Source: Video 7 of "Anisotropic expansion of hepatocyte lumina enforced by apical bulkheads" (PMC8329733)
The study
The authors isolate primary hepatoblasts (Dlk1+ liver progenitor cells) from embryonic mouse livers and culture them as they differentiate into hepatocytes. Neighbouring cells form a lumen, lined by their apical membranes, between them; in the liver such lumina are the bile canaliculi. The authors film lumen formation and use siRNA to test which genes affect it.

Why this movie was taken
It is part of the live imaging of cells transfected with siRNA against Rab35, a small GTPase; luciferase siRNA is the control in the study but is not shown here. Left panel: brightfield. Right panel: LifeAct-EGFP (green), which labels F-actin; F-actin is enriched at the apical surface. Both panels show the same field, on a widefield epifluorescence microscope with a 20x objective. Imaging in the study began on day 3 of culture. One image every 10 min; the movie covers 29 h at 12,000x normal speed. No clock is visible in the frames supplied. Scale bar 10 µm.

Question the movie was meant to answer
When Rab35 is silenced, what happens at the contact between two neighbouring differentiating hepatoblasts over time, and what do the shape and actin pattern of any lumen look like?

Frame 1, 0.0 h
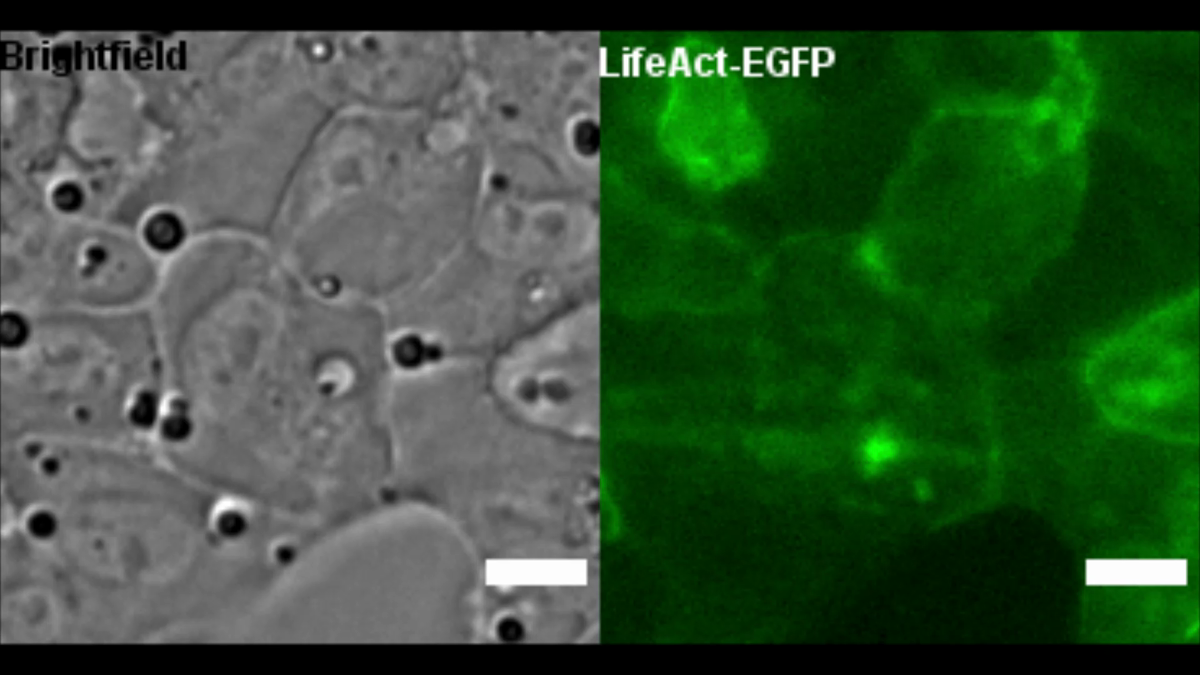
These cultured liver progenitors are becoming hepatocytes, and neighbours are at the stage when they can build a shared lumen. In hepatocytes generally, each cell makes an apical patch within its lateral contact. Tight junctions seal the rim, membrane traffic delivers apical proteins, and transport of solutes draws in water to open the space. Cortical actin and myosin resist the pressure, so the lumen's shape reflects both secretion and the mechanics of its wall. Hepatocyte lumina start small and round, then normally elongate into narrow canaliculi (PMC9930133), unlike the rounder lumina of many other epithelia. Rab35 regulates endosomal recycling and actin, and in kidney cells it tethers apical cargo at the site of the new lumen (PMC4822036). Silencing it asks whether hepatocytes still open a lumen, and with what shape.

At the start the cells are already packed into a sheet with distinct borders. LifeAct-EGFP levels differ greatly between cells, so brightness cannot be compared directly from cell to cell. The oval cell near the centre carries a thin actin cortex with denser patches at two corners, one around a small rounded structure; these could be early apical sites or simply junctional actin or a vacuole. Its contact with the large cell below shows no clear lumen yet. Two larger actin-walled spaces, one at upper left and one to the right of the large cell, have smooth, refractile interiors without a visible nucleus, so lumina probably already exist elsewhere in the sheet. The smooth, LifeAct-poor area at the lower edge is probably a cell-free gap, or a non-expressing cell.

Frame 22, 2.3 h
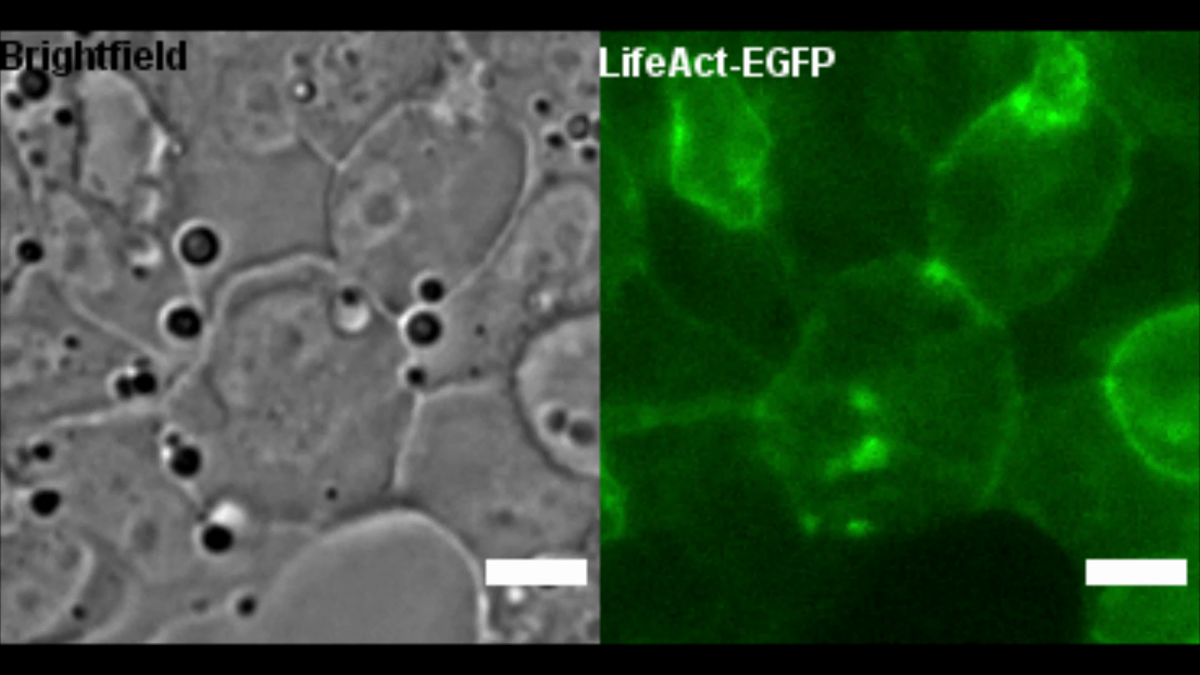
The oval cell and the large cell below it are reorganising actin at their shared contact, but have not opened a visible lumen there. The patch at the end of this contact persists, first diffuse, and by 2.0 to 2.3 h it is compact and continues as a thin line along the border. Actin is probably being recruited to the junction, either as maturing adhesion and tension or as an early apical site; LifeAct alone cannot separate these.

At the oval cell's opposite corner, denser actin resolves into a small ring by 2.0 h. This could be the wall of a tiny lumen, a vacuole or a protrusion from a neighbour.

The large cell loses its long, parallel actin bands, probably basal stress fibres, while its cortex becomes distinct and its internal patch splits into several. This suggests a shift from basal to cortical actin, although a change in focus could contribute in widefield.

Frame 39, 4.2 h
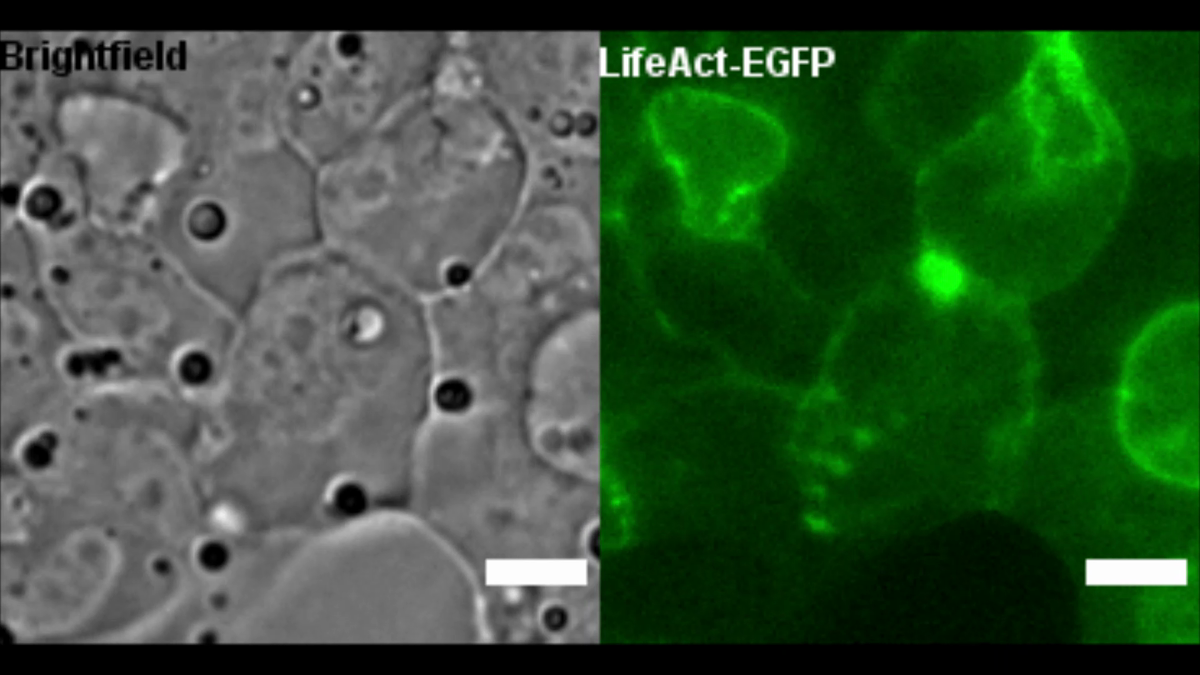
The oval cell and the large cell below it are concentrating F-actin into one site on their shared contact, as expected if they are setting up an apical patch. The bright focus spreads from about 2 to 11 µm² between 2.3 and 3.3 h and to about 19 µm², or 4 to 5 µm across, by 4.2 h, while the actin line along the rest of the border weakens. Actin is probably gathering there through local assembly, inward flow along the junction, or both. A second lobe at 3.9 h has merged or moved by 4.2 h, so the site is still being remodelled. The focus looks solid, although its signal reaches the display limit, which could hide a narrow cleft; brightfield shows no cavity there. A lumen has therefore not visibly opened. The refractile vacuole in the large cell lies several micrometres away.

The large cell's internal patches break into small puncta near its lower side, perhaps remnants of adhesions.

The ring in the oval cell's far corner enlarges by 3.3 h and then takes an irregular outline. It encloses a pale, refractile area in brightfield that reaches up to the cells above, so a small lumen at that corner bulging into the oval cell is the likelier reading, with a neighbour's protrusion still possible.

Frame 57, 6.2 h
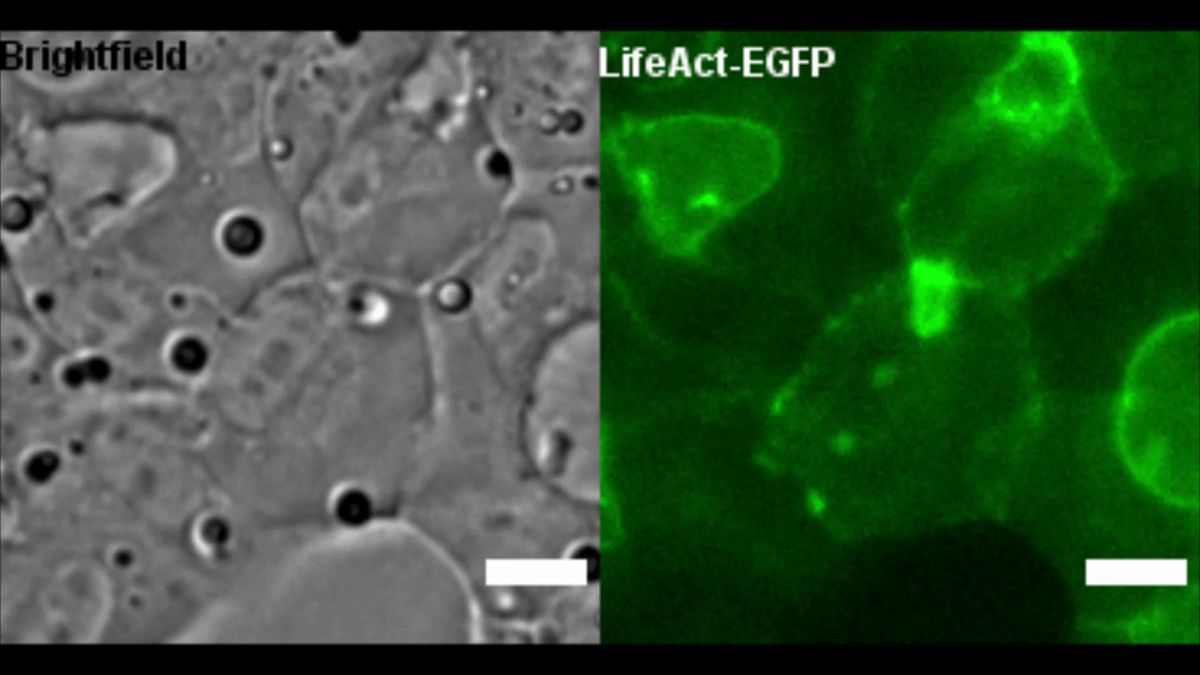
The oval cell and the large cell are now extending their shared actin-rich site rather than only strengthening it, probably an early apical domain growing before or just as it opens. From 4.2 to 5.6 h the focus stays compact but keeps changing outline. By 6.2 h it has lengthened to about 8 µm and pushed into the large cell. Its newer part seems slightly dimmer inside than at its edges, which hints at a small actin-walled pocket; widefield blur and the lack of a clear matching cavity in brightfield leave a solid actin bundle or protrusion possible. The refractile vacuole lies beside it, but the frames do not show them joining.

The actin line along the rest of the contact returns by 5.9 h and a brief spur enters the oval cell, so actin still exchanges dynamically with this site.

The large cell's puncta regroup, then thin out. In the oval cell's far corner, a ring about 4 µm across surrounds a pale, round body at 4.9 h, is replaced by dense stacked actin at 5.6 h, and gives way to an open ring by 6.2 h. Lobes of a corner lumen that fill and are squeezed shut would look like this, as could vacuoles; a ruffling protrusion is less likely.

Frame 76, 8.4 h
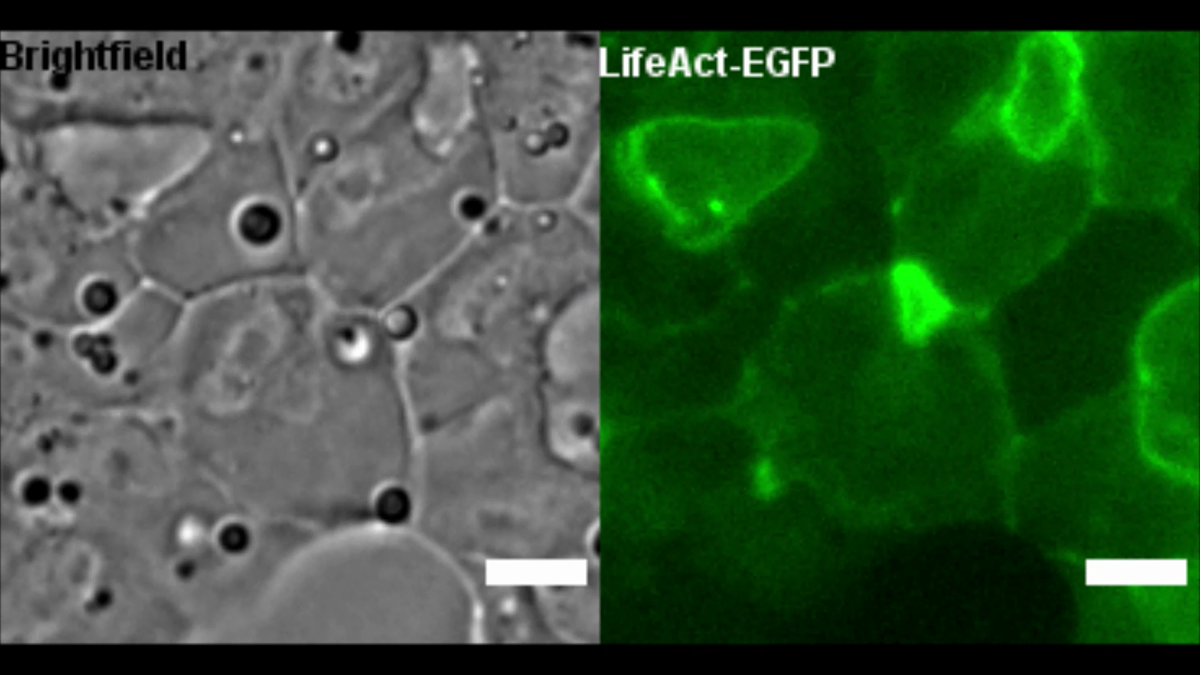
The oval cell and the large cell are still remodelling their shared actin-rich site, and have not clearly opened it. The 6.2 h extension is mostly withdrawn by 6.6 h, when the bright site has shrunk from about 30 to 16 µm². It grows again at 7.2 h, shrinks within 10 min, then extends into the large cell from 7.7 h and this time is kept, as a broad wedge about 8 µm long and 34 µm² by 8.4 h. Apart from a narrow, slightly dimmer streak in its lower half, the wedge looks solid; the signal is near the display limit and brightfield shows no matching cavity, so a thin cleft is neither shown nor excluded. Repeated growth and withdrawal suggest continuing actin assembly and contraction at a probable early apical site, which starts at a corner shared with a third cell.

The large cell gathers its internal puncta into a short bar by 7.4 h and loses it by 7.7 h, while cell borders sharpen and straighten, perhaps through junctional tension or a focus shift.

The far-corner ring becomes a smooth, actin-walled oval matching a pale brightfield area, which strengthens the lumen reading there.

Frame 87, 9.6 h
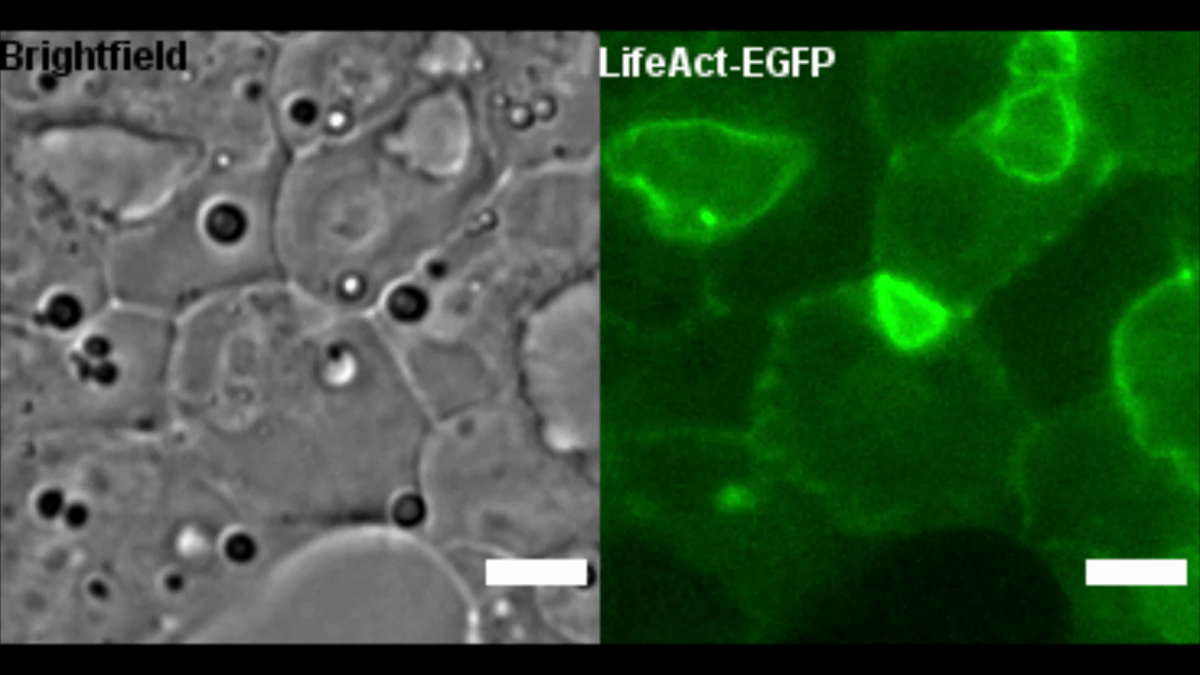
The oval cell and the large cell are probably beginning to open a lumen at their shared actin site. The wedge broadens from 8.4 h, and at 8.6 to 8.7 h a narrow dimmer band lies inside it. From 9.2 h the centre stays clearly dimmer than the rim, and by 9.6 h the lower tip has rounded off, leaving a compact pocket about 7 to 8 µm across its outer edge. Fluid entering between two apical membranes would push their actin cortices apart and round the space in this way, though secretion is not visible here. Brightfield still shows no distinct cavity, so redistribution of actin within a solid patch remains possible.

To the right, the large refractile space starts to lose its smooth, convex wall and gains a corner by 9.6 h, so pressure or tension there is changing too.

The far-corner ring becomes rounder and thinner-walled around a matching pale area, and a narrow neck now separates it from a second ring in the cells above. This fits a lumen lobe being pinched off into the oval cell.

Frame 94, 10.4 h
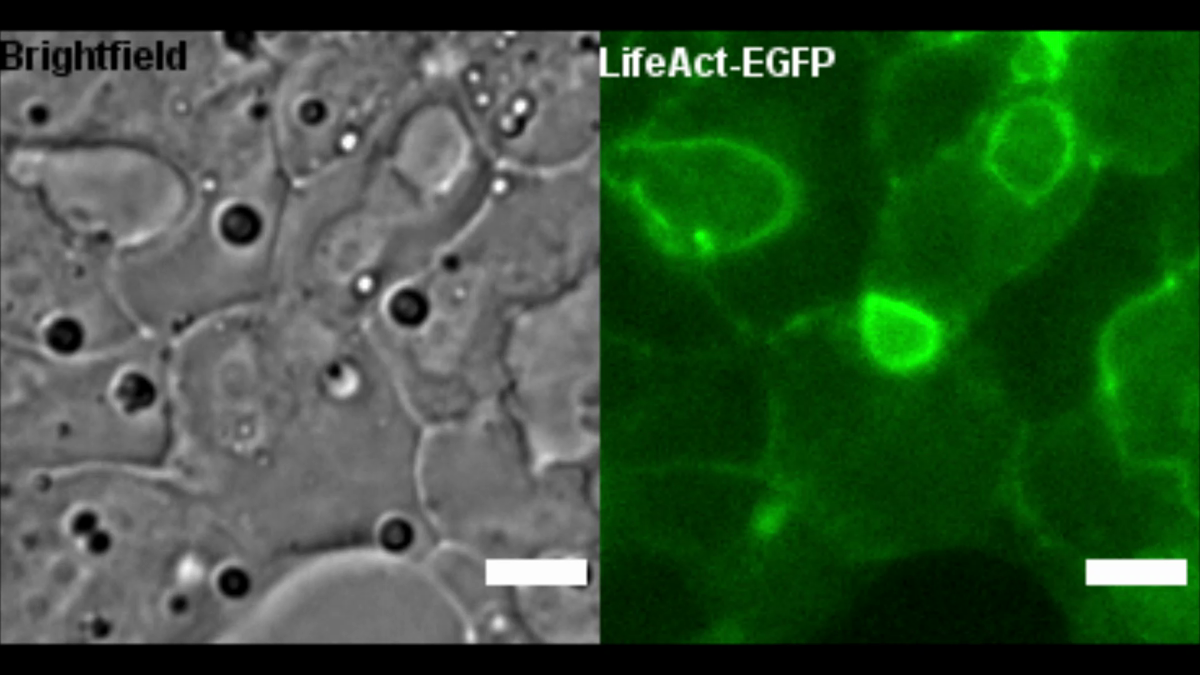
The oval cell and the large cell are probably inflating a small lumen at their shared actin site. The bright LifeAct rim around a dimmer centre persists from 9.6 to 10.4 h, unlike the earlier transient extensions, so the pocket reading gains support. The pointed wedge becomes a D-shaped pocket about 8 µm across its outer edge, and the distance between opposite walls grows from about 5.3 to 6.2 µm. Its face toward the large cell bows outward, while the face toward the oval cell stays comparatively flat. Rising fluid pressure would push out the softer wall first, so cortical tension may differ between the partners. Signal across the centre probably includes out-of-focus actin above and below the space. Brightfield still shows no sharp cavity, so this remains unproven, and it is too early to call the rounding a Rab35 effect.

The other actin-walled spaces change in opposite ways. The upper-left one loses its pointed end and becomes smoothly curved, as a filling lumen would, while the refractile space to the right becomes cornered and angular, as if losing pressure or being pulled at its junctions. The far-corner ring stays round and is now separate from the ring above it.

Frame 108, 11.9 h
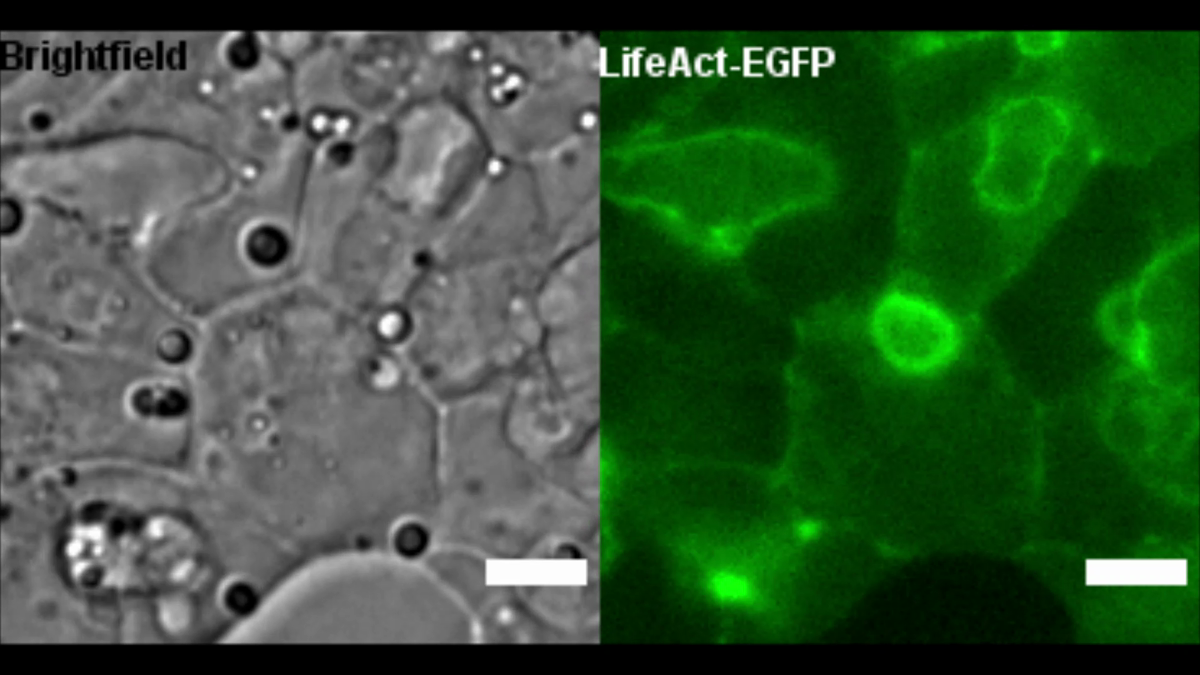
The oval cell and the large cell are probably still filling their shared lumen, which is rounding up. The actin-walled pocket keeps a sharp corner through about 11.4 h; by 11.9 h the corner has softened and the ring is closer to circular, though still somewhat flattened toward the oval cell. Its outer edge is about 9 µm across and its centre is dimmer against a continuous rim. The distance between walls grows only from about 6.2 to 6.7 µm. Rounding with slight growth fits inward fluid transport against a contractile actin cortex. Brightfield still shows no sharp cavity, and without the control the round shape cannot be assigned to Rab35 loss.

The refractile space to the right collapses: from 10.7 h its wall folds inward and by 11.9 h it is broken into several small, actin-lined compartments. A large lumen has probably emptied or been squeezed, so lumina in this sheet can fail. The upper-left space stretches into an angular spindle and the far-corner ring becomes indented, as lumina would if neighbouring cells or junctions pulled on them.

At lower left, a granular, vesicle-filled body appears with a dense actin patch by 11.7 to 11.9 h, perhaps a dying or contracting cell.

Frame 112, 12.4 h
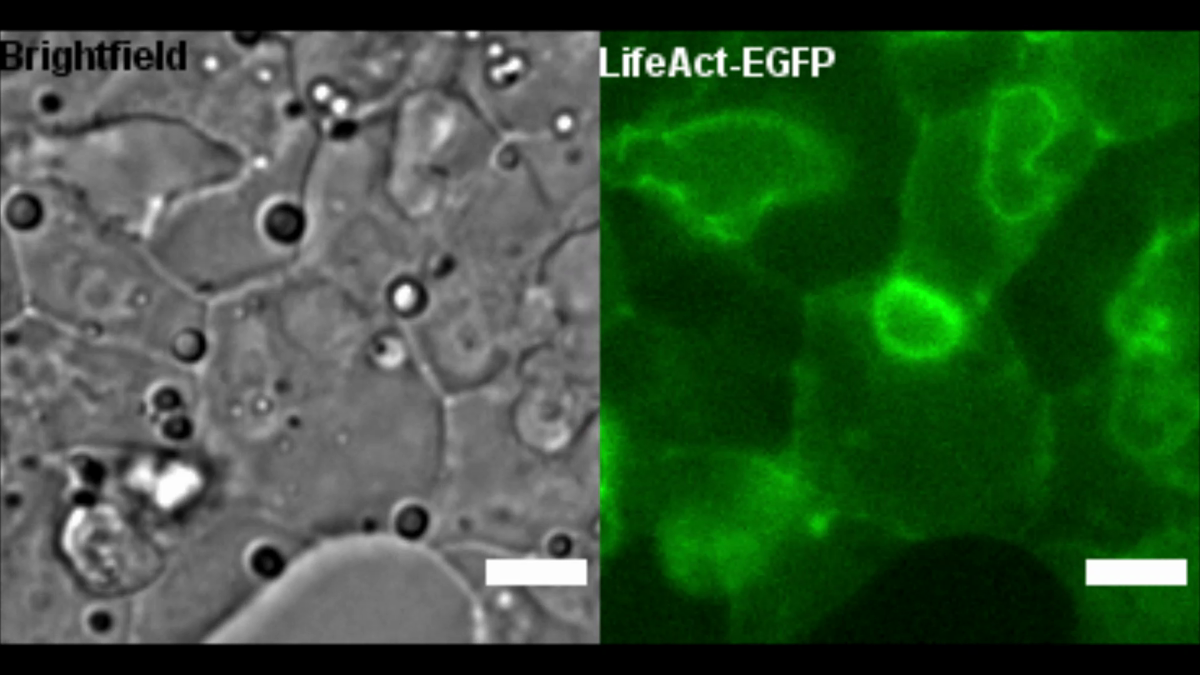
The oval cell and the large cell are probably still filling their lumen slowly. Over this half hour the distance between its actin walls changes by only about 0.2 µm, from 6.7 to 6.9 µm, which is in line with its earlier slow growth and too little to tell filling from a pause. The outer actin ring is about 9 µm across, and by 12.4 h its centre is darker and its rim sharper, with one side still slightly flattened. Brightfield shows a faint rounded outline in the matching place, the best support there so far for a fluid-filled space. The cell borders also sharpen in this frame, so a focus shift may be revealing a cavity that was already present.

The far-corner ring deepens its notch into a kidney shape and the upper-left space becomes more angular, fitting lumina deformed by their neighbours. The collapsed space to the right remains a cluster of small actin-lined compartments.

At lower left, the granular body loses its compact actin patch by 12.0 h, then by 12.3 to 12.4 h resolves into a highly refractile clump and a rounded granular part. This favours a dying, fragmenting cell, although death is not directly labelled.

